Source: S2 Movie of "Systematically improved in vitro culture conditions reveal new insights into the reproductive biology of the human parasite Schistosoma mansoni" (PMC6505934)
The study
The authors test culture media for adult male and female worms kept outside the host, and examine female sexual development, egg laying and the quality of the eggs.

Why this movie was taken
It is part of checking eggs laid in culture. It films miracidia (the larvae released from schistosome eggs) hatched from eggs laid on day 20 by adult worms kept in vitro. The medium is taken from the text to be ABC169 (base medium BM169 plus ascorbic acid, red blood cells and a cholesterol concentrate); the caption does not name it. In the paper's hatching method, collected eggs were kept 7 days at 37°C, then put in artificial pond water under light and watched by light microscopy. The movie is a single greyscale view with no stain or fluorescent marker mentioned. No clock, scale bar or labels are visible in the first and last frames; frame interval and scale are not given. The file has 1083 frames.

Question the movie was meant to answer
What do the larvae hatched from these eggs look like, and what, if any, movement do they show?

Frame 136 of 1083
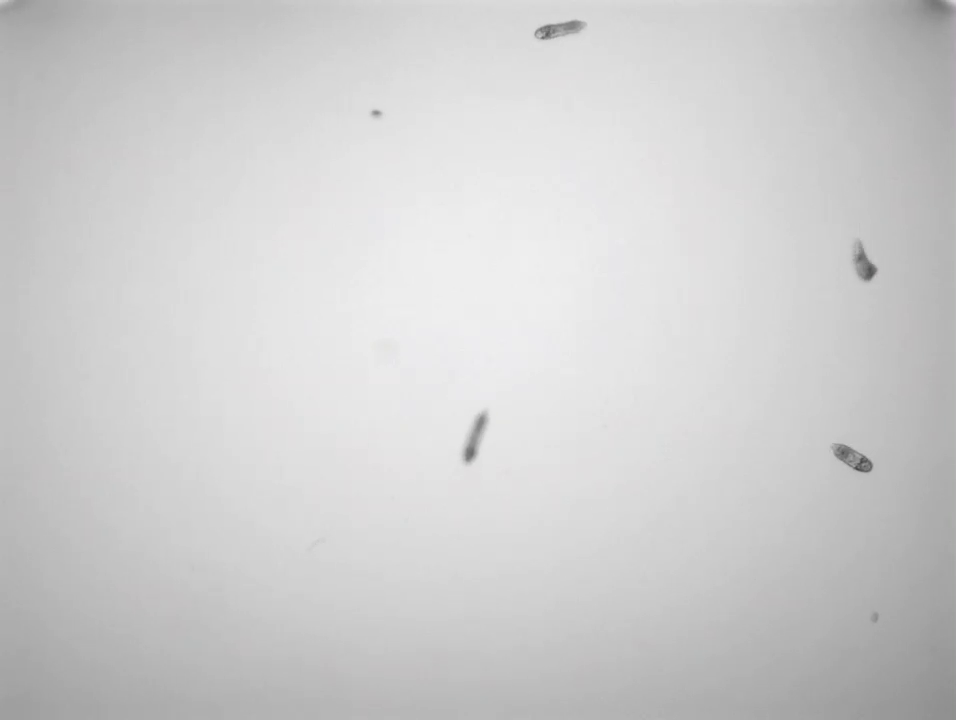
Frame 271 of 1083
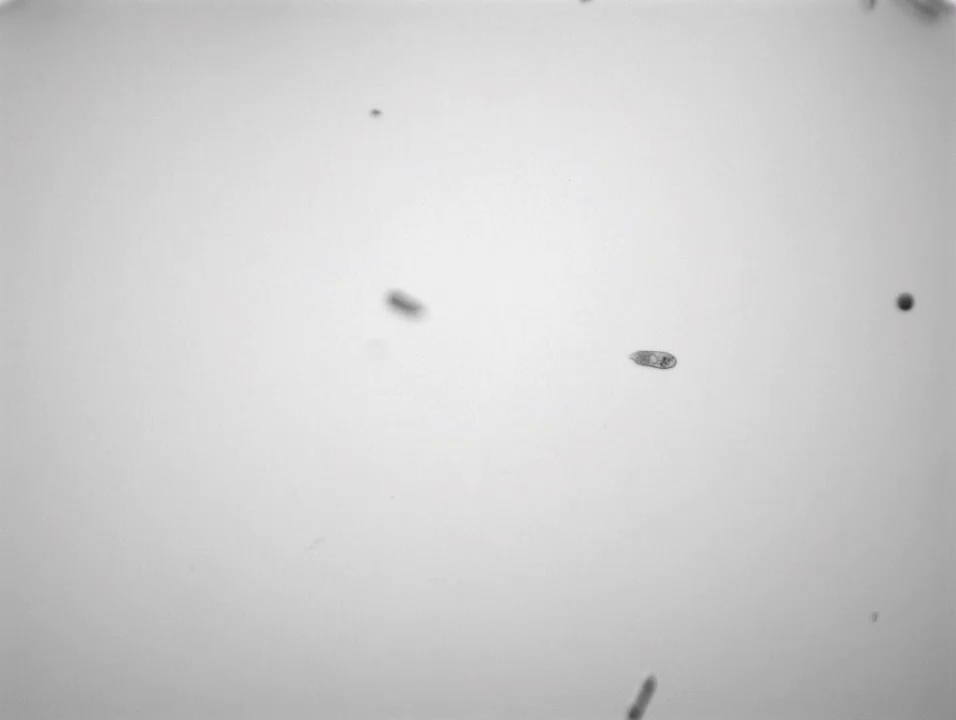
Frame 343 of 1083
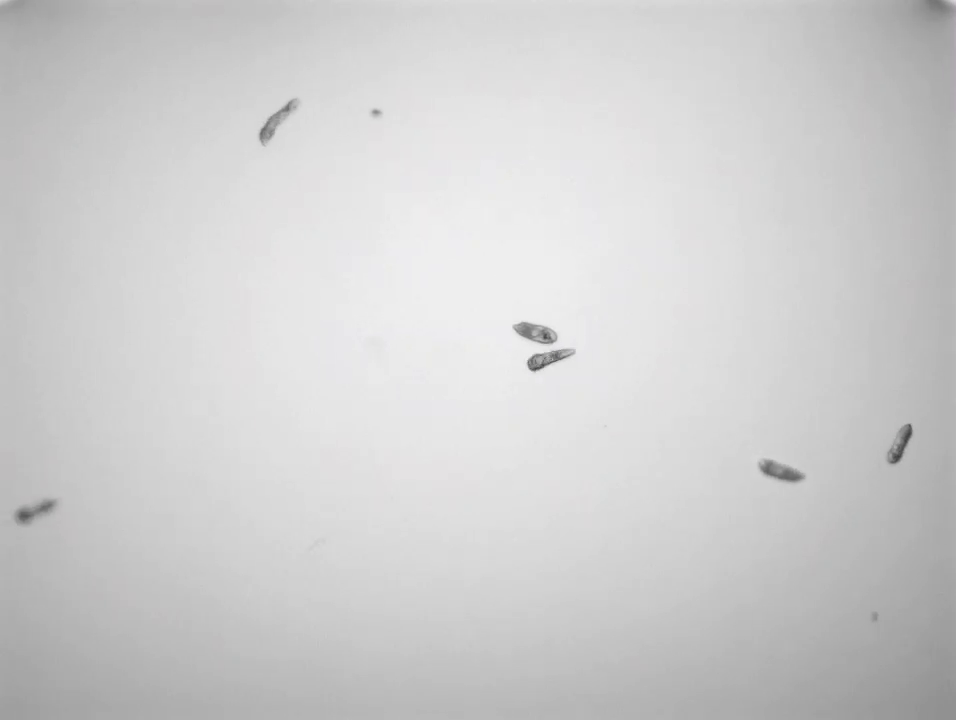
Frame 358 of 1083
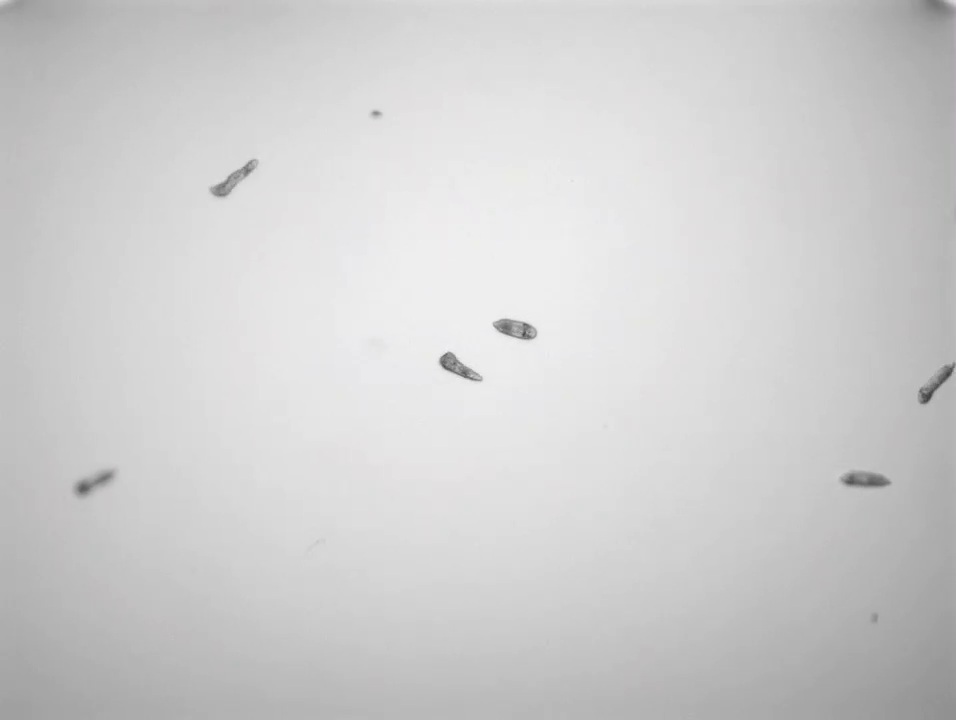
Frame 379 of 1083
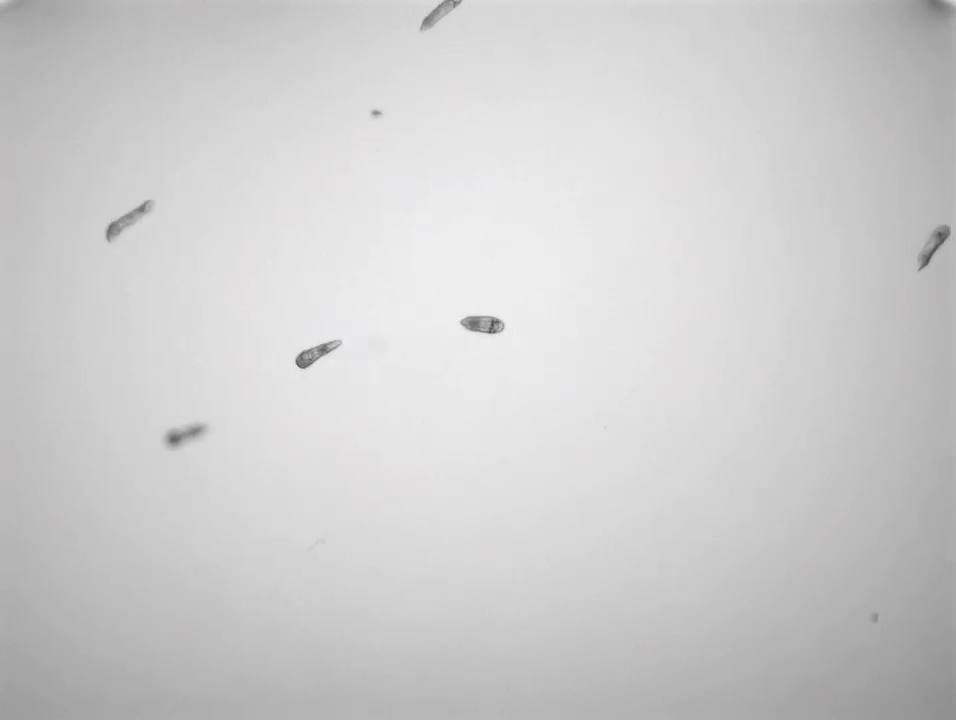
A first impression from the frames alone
Reversible upright, turning-in-place episode followed by a run in nearly the opposite direction. Seen: after crossing rightward, the club-shaped larva becomes a compact dark body that barely travels from about frame 151 to 283. Its teardrop point sweeps round in one direction, it is a small disc at 271-278, and it then swims off fast leftward. Inference: it was probably end-on against the floor or a surface, with its cilia still spinning it. It looks most disc-like shortly before leaving, so escape was probably abrupt rather than a slow topple. The episode acts as a pause and reversal, which could be passive trapping at a boundary or an active search behaviour. Whether it was anchored by suction, secretion or thrust cannot be told.

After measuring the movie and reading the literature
Swimming larva stands on end, then turns back
One swimming schistosome larva stood end-on to the camera for about 130 frames, probably nose-first against the top or bottom of its dish, while its rear tip swung slowly round, and it then tipped flat within about 15 frames and swam back the way it had come.

Miracidia are ciliated larvae that roll as they swim. In this clip most cross the field steadily. One club-shaped larva does something else, and the first reader's description largely holds. It is a single complete case.

It swims rightward, broad end first, at about 7.3 px/frame. From about frame 47 it loops and looks shortened, so the approach was less direct than described. From 151 to 283 its centre stays within about 20 px. Its outline falls from 52 x 17 to about 22 x 21 px and its peak optical density about doubles, while summed density stays within roughly 20%. That is what a slender body looks like end-on. A ball of equal volume would be about 30 px across.

Was it simply swimming away in depth? Probably not. Its focus wavered (0.19-0.33) but did not fall over 120 frames, whereas the same measure caught a neighbour dropping from 0.36 to 0.11 in about 80 frames. The broad leading edge softened on approach, stayed soft while upright and sharpened again by 313, so the leading end lay at another depth. A horizontal boundary is the best reading. The surface itself is not seen, and which surface is unknown.

The tip swings counter-clockwise about 1.4 turns, but two intervals are too round to read; about 140 degrees of the sweep is directly readable. Against the idea that cilia simply kept spinning it, the turn took about 100 frames per revolution with pauses, while two free larvae suggest 35-40 frames at its speed. Wall drag or active probing could explain the lag. Neither was tested.

The exit took about 15 frames, from disc to full length, and the larva left near 180 degrees, nearly opposite its first heading. It was a quick, visible tilt.

Does it repeat? Another larva becomes a disc at 1075-1083, where the file ends. It is much softer (0.13), so it is neither a full repeat nor evidence of the same surface. The movies opened, of an egg and of cercariae, cannot test it.

The source paper uses the movie only to show viable larvae. Published work already has abrupt turnabouts of this species at an air bubble (PMC4931419), rotation about the anterior point after snail mucus (PMC6358113), and simulated swimmers stopping upright at a wall (PMC6284593). What remains is detail: one well-resolved hold, slow sweep and release. It is best taken as ordinary surface contact. Side-view filming of many contacts would separate trapping from probing.

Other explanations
1. Contracted into a ball in mid-water (about 5%). For: the body was already wider (21 px) and shorter (38-39 px) at 47-149, so some contraction is possible. Against: a ball of the volume of a 55 x 18 px body would be about 30 px wide (calculation, thresholded widths); 22 px was measured.
2. Swimming along the optical axis (about 8%). For: gives a disc with no lateral travel, and focus did vary. Against: about 900 px of depth at its own speed (about 16 body lengths) with no lasting blur, when the same measure detects blur in a neighbour.
3. Anchored by secretion or suction, or active probing (about 35%, overlapping the boundary reading). For: rotation about the anterior point after snail mucus is known (PMC6358113); the tip turns more slowly than expected free roll. Against: no snail cue is described and release was clean. Not separable here.
4. Spontaneous sharp turn unrelated to a surface (about 7%). For: it was looping beforehand. Against: the long stop and leading-end focus record.
5. Artefact: splice, freeze, drift, segmentation (about 1%). Against: other larvae keep swimming in the same frames.

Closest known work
Nearest: PMC4931419 (opened): S. mansoni miracidia swim in almost linear tracks with 'abrupt turnabouts upon contact with an obstacle (an air bubble)'. Same: species, reversal on contact. Differs: obstacle in the plane; no upright hold or tip sweep in the passages read.
PMC6358113 (opened): after snail mucus, localised movement and 'periods of rapid rotation from their anterior point'; peptide P12 gave 'small magnitude rotations'. Same: turning about the front. Differs: snail cue, later stage of response; here slow and reversible within the clip, no cue described.
PMC6284593 (opened): simulated ciliate-like swimmers can stop perpendicular to a wall. Same: upright stop by thrust. Differs: model only.
PMC3794946 (opened): Tetrahymena slowed at the water-air interface, some escaping and accelerating. Differs: they move along it.
PMC12704881 (opened): more turning on leaving a snail cue; a chemical, not physical, boundary.
PMC12393456 (opened): nothing relevant in the passages returned.
Left as new: only the frame-by-frame detail of one upright hold, slow tip sweep and release.

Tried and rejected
- Fourier analysis of the slow larva's lateral asymmetry gave no clear period; autocorrelation did (146 frames, peak 0.48).
- Roll rate of the target itself after release: peak at 40 frames of only 0.01, not relied on; three other tracks (A, B, D) had weak or no peaks. The expected free roll of 35-40 frames is therefore an extrapolation from 2 larvae.
- Tip angle in near-round frames: the darkest-region and outline measures disagree, so those intervals are bridged, not read.
- The late disc as a repeat: its centre moved within about 4 px over 1075-1083, but 9 frames are too few and its focus differs.
- Claim that summed density 'barely changed': narrowed after the full range was listed.
- Target values after frame 335: the first track jumped to the slow larva where the two met; a restarted track was used.
- Real speed and spin per second: no scale or clock.

